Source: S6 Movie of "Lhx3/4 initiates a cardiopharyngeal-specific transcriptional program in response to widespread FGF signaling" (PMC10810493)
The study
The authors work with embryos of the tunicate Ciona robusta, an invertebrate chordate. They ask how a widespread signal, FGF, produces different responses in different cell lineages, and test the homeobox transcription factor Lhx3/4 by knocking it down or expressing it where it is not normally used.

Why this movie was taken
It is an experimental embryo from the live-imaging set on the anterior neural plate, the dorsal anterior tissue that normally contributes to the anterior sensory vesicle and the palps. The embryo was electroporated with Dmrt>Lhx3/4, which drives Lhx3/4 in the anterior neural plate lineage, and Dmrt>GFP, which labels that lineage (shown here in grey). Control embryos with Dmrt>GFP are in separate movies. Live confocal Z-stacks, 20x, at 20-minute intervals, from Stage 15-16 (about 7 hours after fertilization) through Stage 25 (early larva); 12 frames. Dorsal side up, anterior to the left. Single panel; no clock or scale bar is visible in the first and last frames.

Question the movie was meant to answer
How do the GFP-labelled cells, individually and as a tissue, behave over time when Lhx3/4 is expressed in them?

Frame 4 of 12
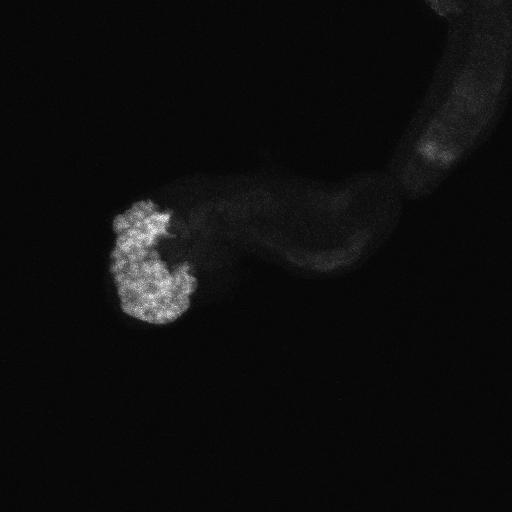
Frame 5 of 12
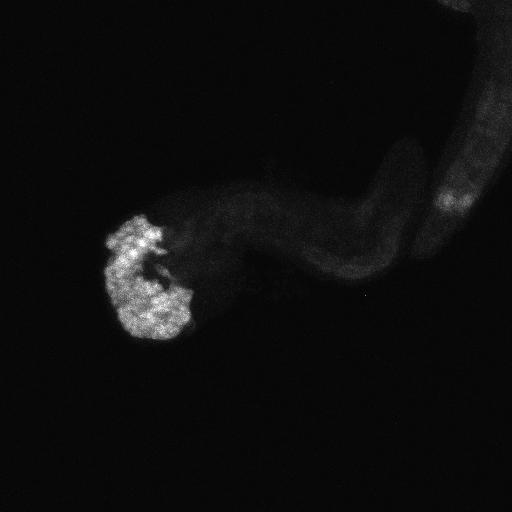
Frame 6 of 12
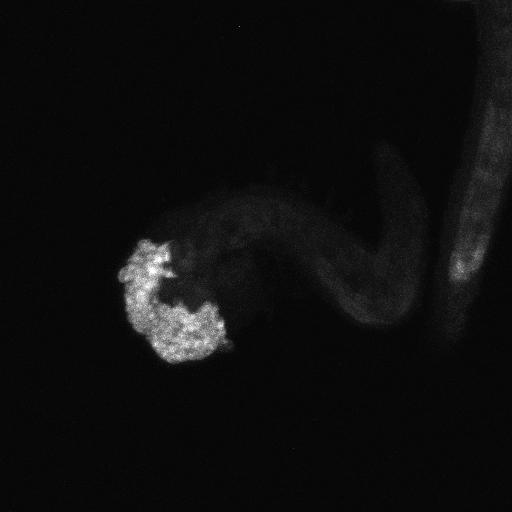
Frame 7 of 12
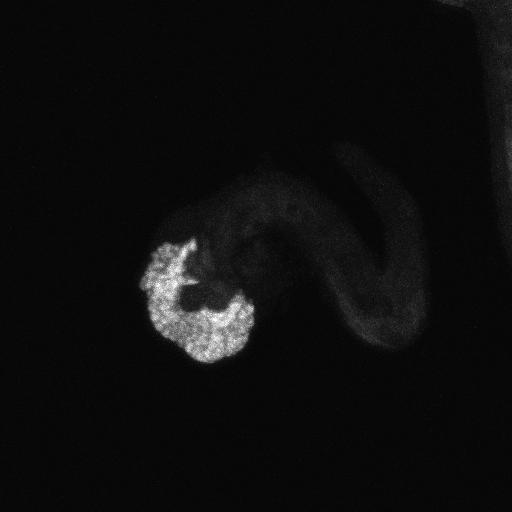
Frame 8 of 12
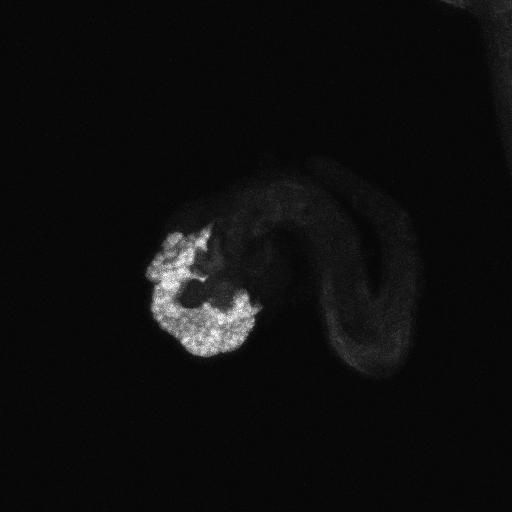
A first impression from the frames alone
Two lasting prominences on facing margins meet partway along the open notch and split it into two pockets, like a misplaced closure point. In the frames, a point on one arm (frame 4) lasts at the same margin site as finger, spike, knobbed stalk and lobe. From about frame 6 a bump persists on the facing margin. The two nearly touch by frame 11 and join, dimly, in frame 12. Neural tube closure in Ciona is known to run posterior to anterior. Here labelled cells make contact at an intermediate site while the posterior arms stay apart. My inference is that some ability to make midline contacts survives in a tissue that otherwise fails to close, and that the finger is a bridging cell or small cell group, not a migrating one. Joining only in projection is also possible.

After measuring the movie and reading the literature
Finger and bump bridge an unclosed brain plate
In one of three sea-squirt embryos filmed with the wrong regulator switched on in the front neural plate, a finger on one arm of the open plate and a bump facing it draw closer over about two hours and join in the last frame, enclosing one pocket and partly outlining a second, but only a flattened view is available.

The test that matters most, whether finger and bump share a depth in frames 10-12, cannot be run: the file holds a flattened view and not the Z-stack. Everything below is about a projection.

In this embryo the anterior neural plate, made to express Lhx3/4, stays a C-shaped sheet around an open notch. The first reader saw a finger on one arm and a bump opposite it approach and meet. The pixels agree, in 1 of 3 experimental embryos and for 1 frame of 12. The finger holds one margin site from frame 4 and the bump is present from frame 6. Their gap falls from 25.5 to 8.5 px over frames 6-11. In frame 12 the weakest point of the path between them reads 83, against 39-46 in frames 9-11, 40 and 51 in the two pockets and 65 in the haze. Only the anterior pocket is ringed; the posterior one is bounded by haze.

Several measurements weaken the join. Arm tips stay about 60 px apart through frame 10, then close to 43 px as the trunk turns. The haze brightens over the same frames, and some raw pixel rows keep a darker strip between lobe and bump. The early narrowing is local; the final step may owe something to tilt.

The geometry repeats in 0 of 4 other movies. S7 has a prominence that crosses its notch, S8 brings its posterior arms together early, and control S4 briefly encloses a notch as well, so an enclosed pocket alone is not special to Lhx3/4.

I favour a long-lived protrusion or small cell group, of the irregular kind the authors report, that ends up against the opposite margin. That is inference: there is no membrane label, and contact, adhesion and cause are untested. A misplaced closure point would need spread from the contact, and the contact appears only in the last frame.

The source paper already shows the structure. Fig 5Ev has an arrowhead on the finger, Fig 5Evi shows the divided notch, and Fig 5F draws an enclosed hole. The text calls it irregular protrusive activity and says one cell in S6 migrates from right to left. The finger stays rooted, so it is not plainly that cell; a dim strand in frame 5 is another candidate. What is left over is that the margins appear to meet. Bulges that meet and leave gaps are known as 'buttoning' in chick, whereas Ciona closure is described as unidirectional zippering. One frame of one embryo cannot carry a claim of buttoning in Ciona.

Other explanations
1) Overlap in projection or tilt, without physical contact (about 25%). Deciding test: shared Z-plane in frames 10-12; cannot be run, the stack is not in the file. For: arm-tip gap falls by over a quarter in frames 10-12 as the trunk turns, haze between the arms brightens, join is dim. Against: steady narrowing in frames 6-10 at constant arm-tip gap. 2) Misplaced closure point, i.e. surviving midline-fusion ability (about 10%). Needs shared depth, junction formation and spread from the contact; the first two cannot be tested here, and no spread is seen because the contact appears only in the last frame. For: facing prominences. Against: 0 of 4 other movies repeat the geometry, pockets also form in a control, and other spikes face no partner. 3) Migration of a cell across, as the authors say happens once in this movie (about 5% for the finger itself). For: direction, upper to lower arm, would fit right to left. Against: the finger never leaves its root; a dim strand seen only in frame 5 is another candidate for their cell.

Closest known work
Nearest: PMC10810493 (source, opened): same embryo, finger marked, bridged form shown and drawn, explained as aberrant protrusion and migration. What is left as new is only the description that finger and bump narrow their gap and join, and a closure reading that is untested. PMC13680966 (opened, passages): chick spinal neural folds have bulges that meet at several 'buttoning' points and leave gaps that close in 20-30 min; similar geometry, but normal chick closure; it also cites Ciona cut experiments in which only the half with the zippering point fuses. PMC12752508 (opened, passages): Ciona closure is unidirectional posterior-to-anterior zippering; Lmx1 misexpression gives zippering failure; no intermediate contact in the passages read. PMC9511217 (opened, passages): Pax3/7 loss in Ciona neural plate borders gives closure defects; no bridge in the passages read. PMC4846376 (abstract only): mouse neural fold protrusions needed for closure; different cells and species.

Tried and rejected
Saturation as the cause: rejected. Motion smear in frame 12: texture autocorrelation showed no clear change, though this would miss a shift between planes. Automatic hole counting in all movies: uninformative for controls, where bright nuclei on a dim background make many spurious holes, so controls were judged by eye. The first saddle measurement gave 37.5, 52 and 52 in frames 9-11 and 81 in frame 12 with a wide window that could include haze; the tight corridor gave 39, 46, 46 and 83. Frame 12 gap of 9.8 px in a check set aside because the box cut the lobe; not re-measured.

